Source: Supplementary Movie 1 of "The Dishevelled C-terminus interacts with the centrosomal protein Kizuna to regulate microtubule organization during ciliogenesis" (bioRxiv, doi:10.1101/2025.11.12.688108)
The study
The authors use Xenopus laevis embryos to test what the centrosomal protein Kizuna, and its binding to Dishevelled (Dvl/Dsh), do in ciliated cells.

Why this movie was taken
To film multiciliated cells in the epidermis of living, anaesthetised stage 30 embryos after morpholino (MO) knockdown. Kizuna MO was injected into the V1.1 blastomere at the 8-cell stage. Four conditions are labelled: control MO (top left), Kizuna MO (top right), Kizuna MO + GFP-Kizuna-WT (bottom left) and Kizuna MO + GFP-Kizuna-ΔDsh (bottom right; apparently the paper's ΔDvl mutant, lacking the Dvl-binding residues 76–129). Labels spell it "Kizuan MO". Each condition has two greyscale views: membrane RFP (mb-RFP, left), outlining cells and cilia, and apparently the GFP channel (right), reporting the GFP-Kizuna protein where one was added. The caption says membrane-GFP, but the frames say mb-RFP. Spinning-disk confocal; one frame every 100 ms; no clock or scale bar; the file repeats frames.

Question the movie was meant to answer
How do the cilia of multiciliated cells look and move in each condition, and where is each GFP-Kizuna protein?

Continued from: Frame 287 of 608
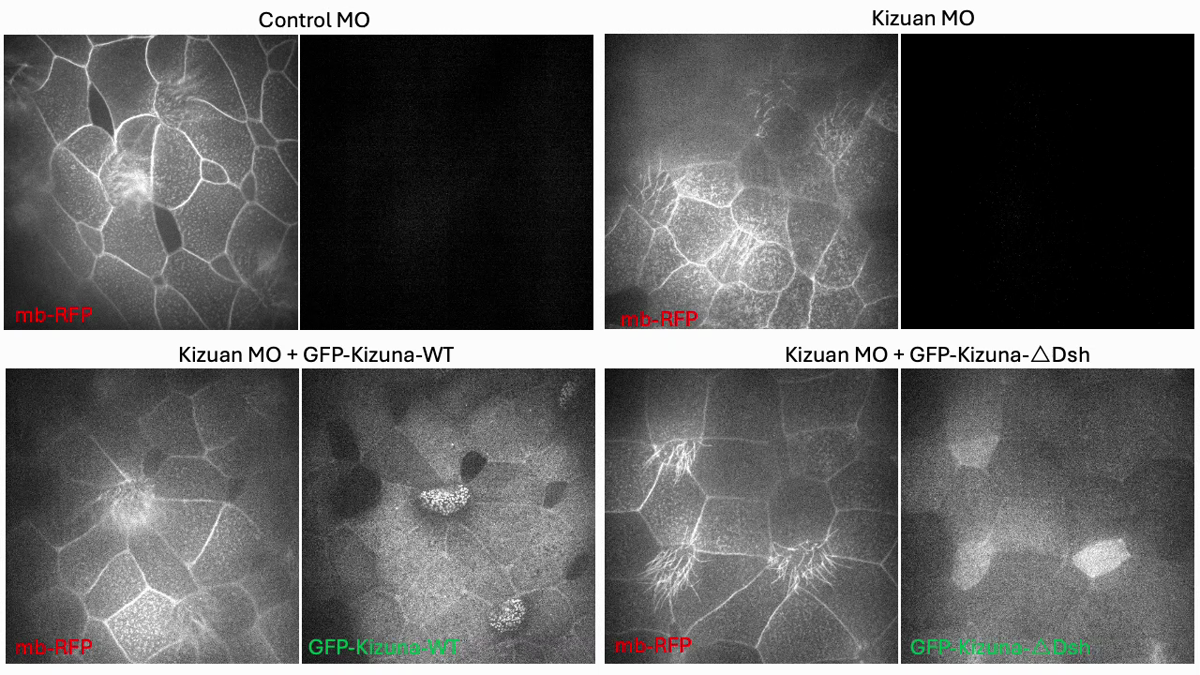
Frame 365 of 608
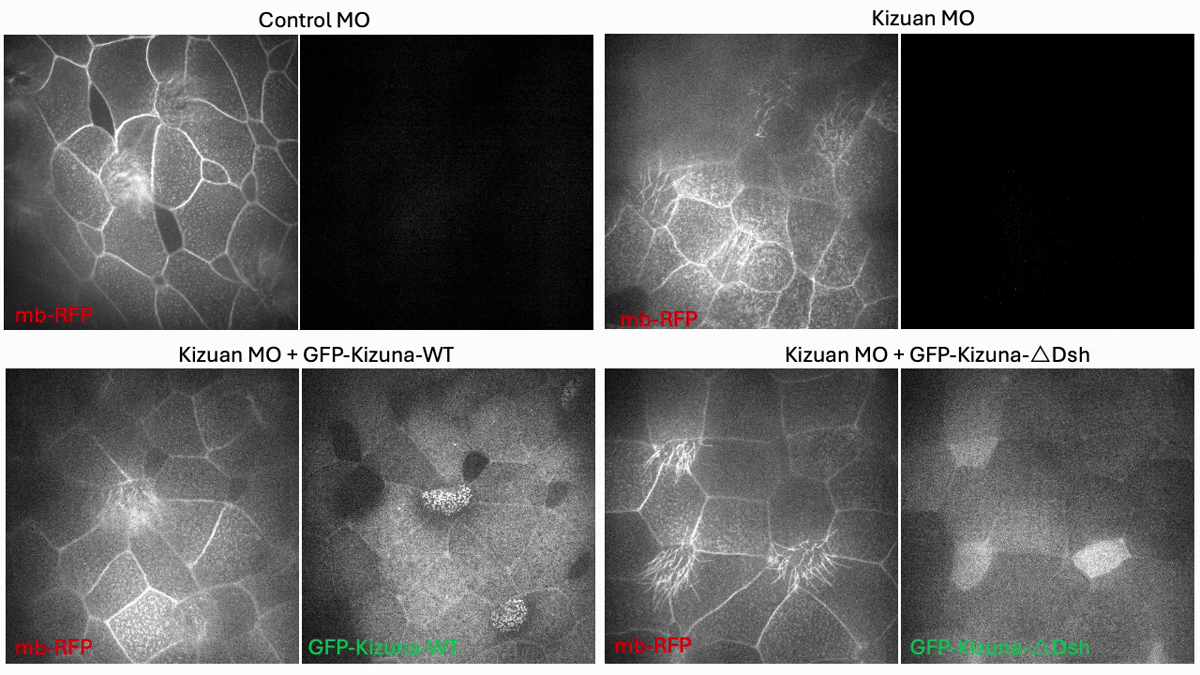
The control and wild-type-rescued cilia continue beating, and the knockdown and ΔDsh cilia continue not to, with no lasting change in any condition. Haze over the central control cell regroups several times while the cell borders below it drift only slightly, and the main wild-type tuft passes from a rounded dome to looser, separate streaks.

Cilia on the upper right-hand knockdown cell keep the pose they had at the start, including the looped one, and those on the left-hand cell do the same. After about six seconds without a visible stroke, residual or occasional beating in these cells looks unlikely.

GFP-Kizuna-ΔDsh remains diffuse, but is brighter in the three ciliated cells than in most neighbours. In Xenopus, multiciliated cells arise in the inner layer and move into the surface, unlike goblet cells (PMC5483018), so they may have inherited a different dose; differences in cell thickness or protein turnover could also contribute. That brightness alone thus does not show recruitment to cilia.

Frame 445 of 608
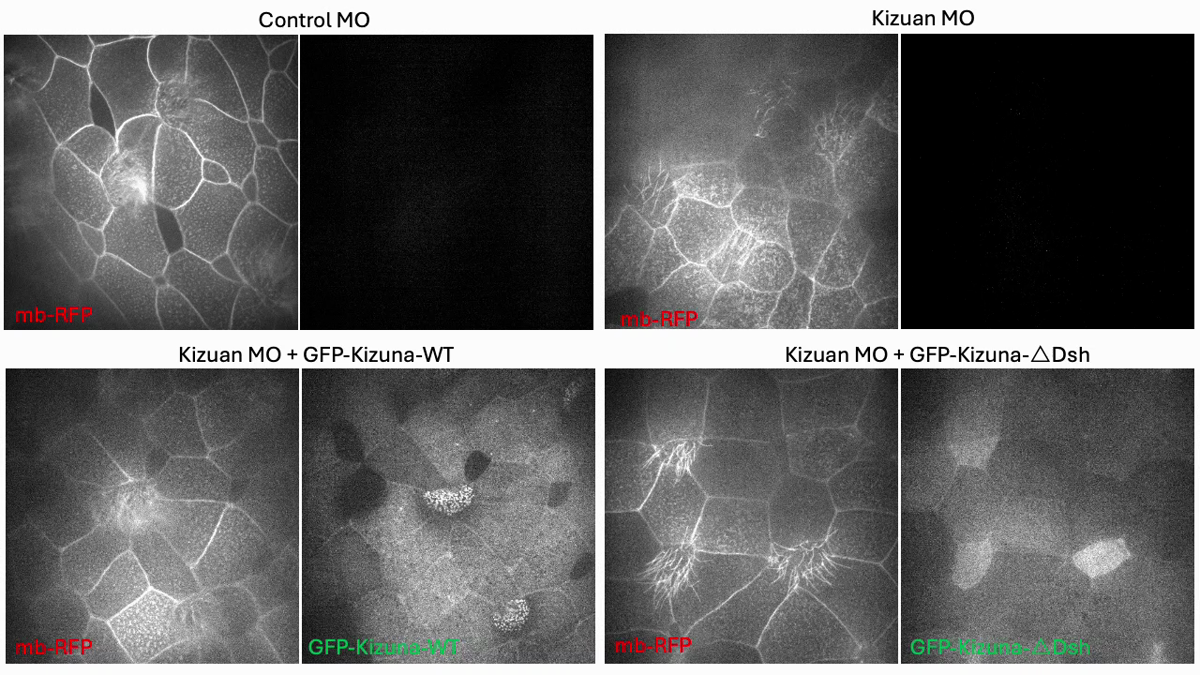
The control and wild-type-rescued cilia keep beating. Haze on the central control cell shrinks to a compact bright patch beside one border, and the main wild-type tuft passes through streaked, domed and looser forms. Restored movement with GFP-Kizuna-WT supports loss of Kizuna, rather than general morpholino toxicity, as the cause of the stalled cilia, although knockdown strength may differ between embryos.

Cilia on the left-hand and upper right-hand knockdown cells keep their poses, as do the ΔDsh filaments, and ΔDsh Kizuna stays diffuse.

GFP-Kizuna-WT remains punctate, but the field in the lower large cell is now clearly notched on one side, where puncta have been fading gradually. The other large cell has had a concave edge from the start and keeps it. Because one cell fades on one side only while the skin drifts, a part of the curved surface leaving the focal plane is likelier than protein leaving the basal bodies, though the movie cannot exclude a local loss.

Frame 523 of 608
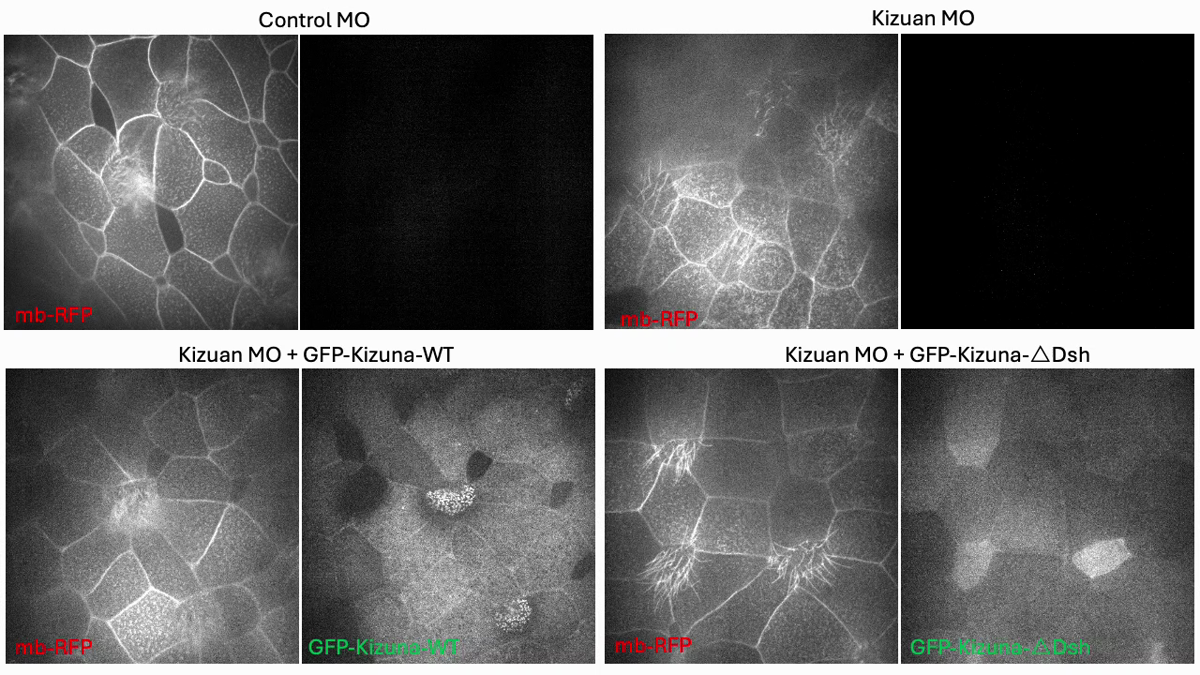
The control and wild-type-rescued cilia are still cycling, and the knockdown and ΔDsh cilia still hold their splayed poses. The compact patch on the central control cell loosens into a wider fan of haze, while the main wild-type tuft stays a blurred dome whose streaks regroup.

The notch in the lower large cell's GFP-Kizuna-WT field persists and is, if anything, deeper, while the tissue goes on drifting and the central cell's puncta stay as bright. Tilt or focus still explains a fade on one side of one cell best, but the puncta do not return, so local protein loss is not ruled out.

A few cells beside the punctate ones remain almost free of GFP, so the construct is inherited mosaically. The smaller ones are probably ionocytes or small secretory cells, which in Xenopus also come from the inner layer (PMC5483018). Morpholino dose may vary between cells too, yet every ciliated cell resolved in the knockdown field is stalled, so each probably received enough to stop its cilia.

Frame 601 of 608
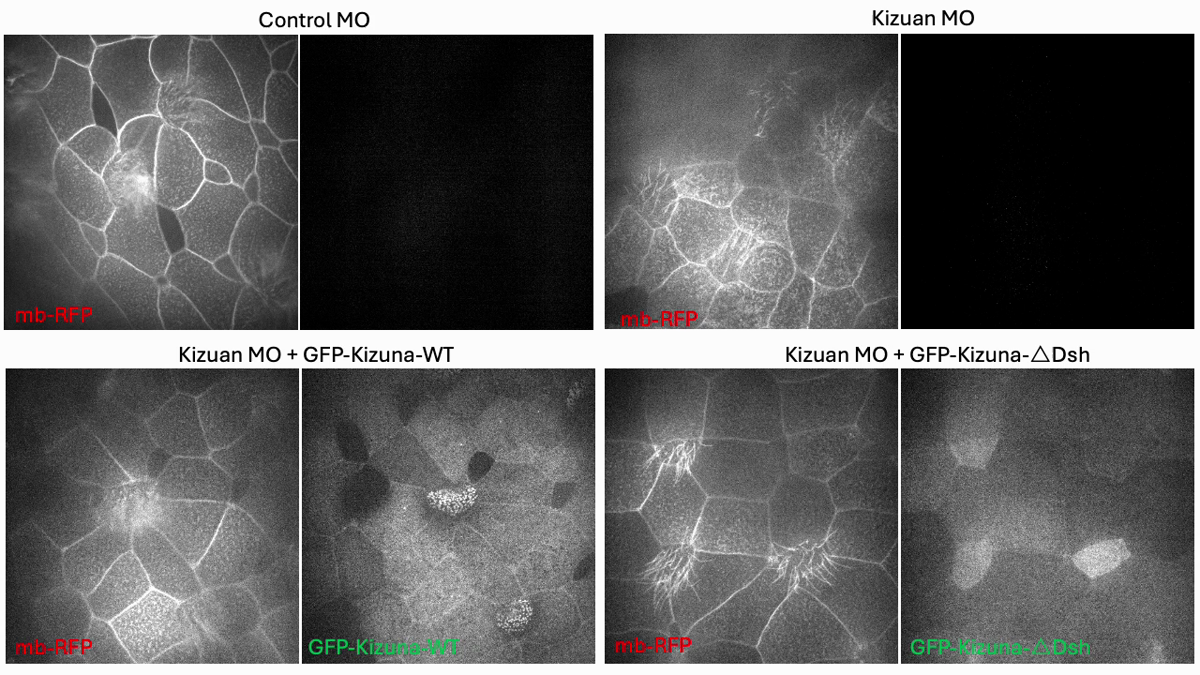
The control and wild-type-rescued cilia are still beating as the movie nears its end, while the knockdown and ΔDsh cilia remain stalled. Haze on the central control cell closes from a fan into a compact, rounded patch, and streaks in the main wild-type tuft blur into a more even dome. The upper right-hand knockdown cilia and the ΔDsh filaments keep the poses of the first image.

The stalled cells still carry cilia, so movement is the clearest defect, but only a few tens can be resolved on each, against about 150 expected from other work (PMC10482390). Some may lie out of focus, so fewer cilia is possible but not shown; Kizuna could act in building cilia as well as in driving them.

GFP-Kizuna-WT remains punctate and ΔDsh diffuse. The pairing of localisation with beating fits a model in which Dishevelled binding holds Kizuna at basal bodies, where it may help organise or anchor them. However, Dishevelled is not imaged, and losing residues 76–129 might also disturb folding or other partners. Basal body markers and counts from more embryos would be needed to test this.

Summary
Xenopus multiciliated skin cells move fluid with many cilia, each driven by dynein and rooted in a docked basal body. The file holds about 100 different images, so at 100 ms each its 608 frames span about ten seconds.

Control cilia beat throughout: their haze gathered into a leaning streak by frame 33, loosened and regrouped through frame 365, and formed a compact patch at frame 601. Cilia with wild-type Kizuna also kept moving, in several cells, over dense GFP-Kizuna-WT puncta that kept their pattern apart from drift and a one-sided fade in one cell. Knockdown cells still carried cilia, but these were separate, splayed and still: the same filaments held the same bends from frame 1 to 601, with no change above image noise. The three ΔDsh cells were just as still, with Kizuna diffuse.

The simplest model is that Kizuna, held at basal bodies through its Dishevelled-binding region, is needed for cilia to beat. The movie fits this but does not show how.

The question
The movie largely answers what it was meant to show. Control and wild-type-rescued cilia move in hazy tufts; knockdown and ΔDsh cilia are splayed and immobile (compare frames 1, 33, 127, 365 and 601). GFP-Kizuna-WT forms apical puncta, probably at basal bodies, whereas ΔDsh stays diffuse even when its images are averaged. Wild-type rescue argues that the defect comes from losing Kizuna, and the paper's other movie shows the same split in single motile cilia of the gastrocoel roof plate.

Beat frequency and stroke direction cannot be read: at about 15 Hz in other work (PMC10482390), cilia complete more than one cycle between images. Only a few tens of cilia are resolved on each stalled cell, so reduced cilium number is possible but unmeasured. Dishevelled and basal bodies are not marked, and each condition shows one field with few cells.

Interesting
The skin drifts steadily in the control and wild-type-rescued fields, by about 2% and 3% of the field width in the membrane view, but not measurably in the knockdown and ΔDsh fields. Beating cilia may be pushing the embryos. I am confident of the drift, but not of its cause, since mounting could differ. Tracking many embryos, with cilia arrested in some, would test this.

In the wild-type field the GFP view is displaced from the membrane view and drifts faster (about 4.5% of the width), so the two were probably recorded one after the other. Puncta and cilia belong to the same cells, but were probably not seen at the same instant. Simultaneous two-channel imaging would link each punctum to its cilium.

Faint GFP lines follow some cell borders with Kizuna-WT (frames 1, 33), and averaging the ΔDsh images shows such lines too. Border signal therefore probably does not depend on Dishevelled binding; overlapping cell edges or RFP bleed-through may explain it. Imaging GFP without mb-RFP would tell.

The stalled cilia do not even sway. Their neighbours are also stalled, so there may be little flow to move them, but the movie alone cannot separate paralysed cilia from generally unwell tissue in those two embryos. Adding gentle external flow, or checking heartbeat and ATP-driven reactivation, would separate these.

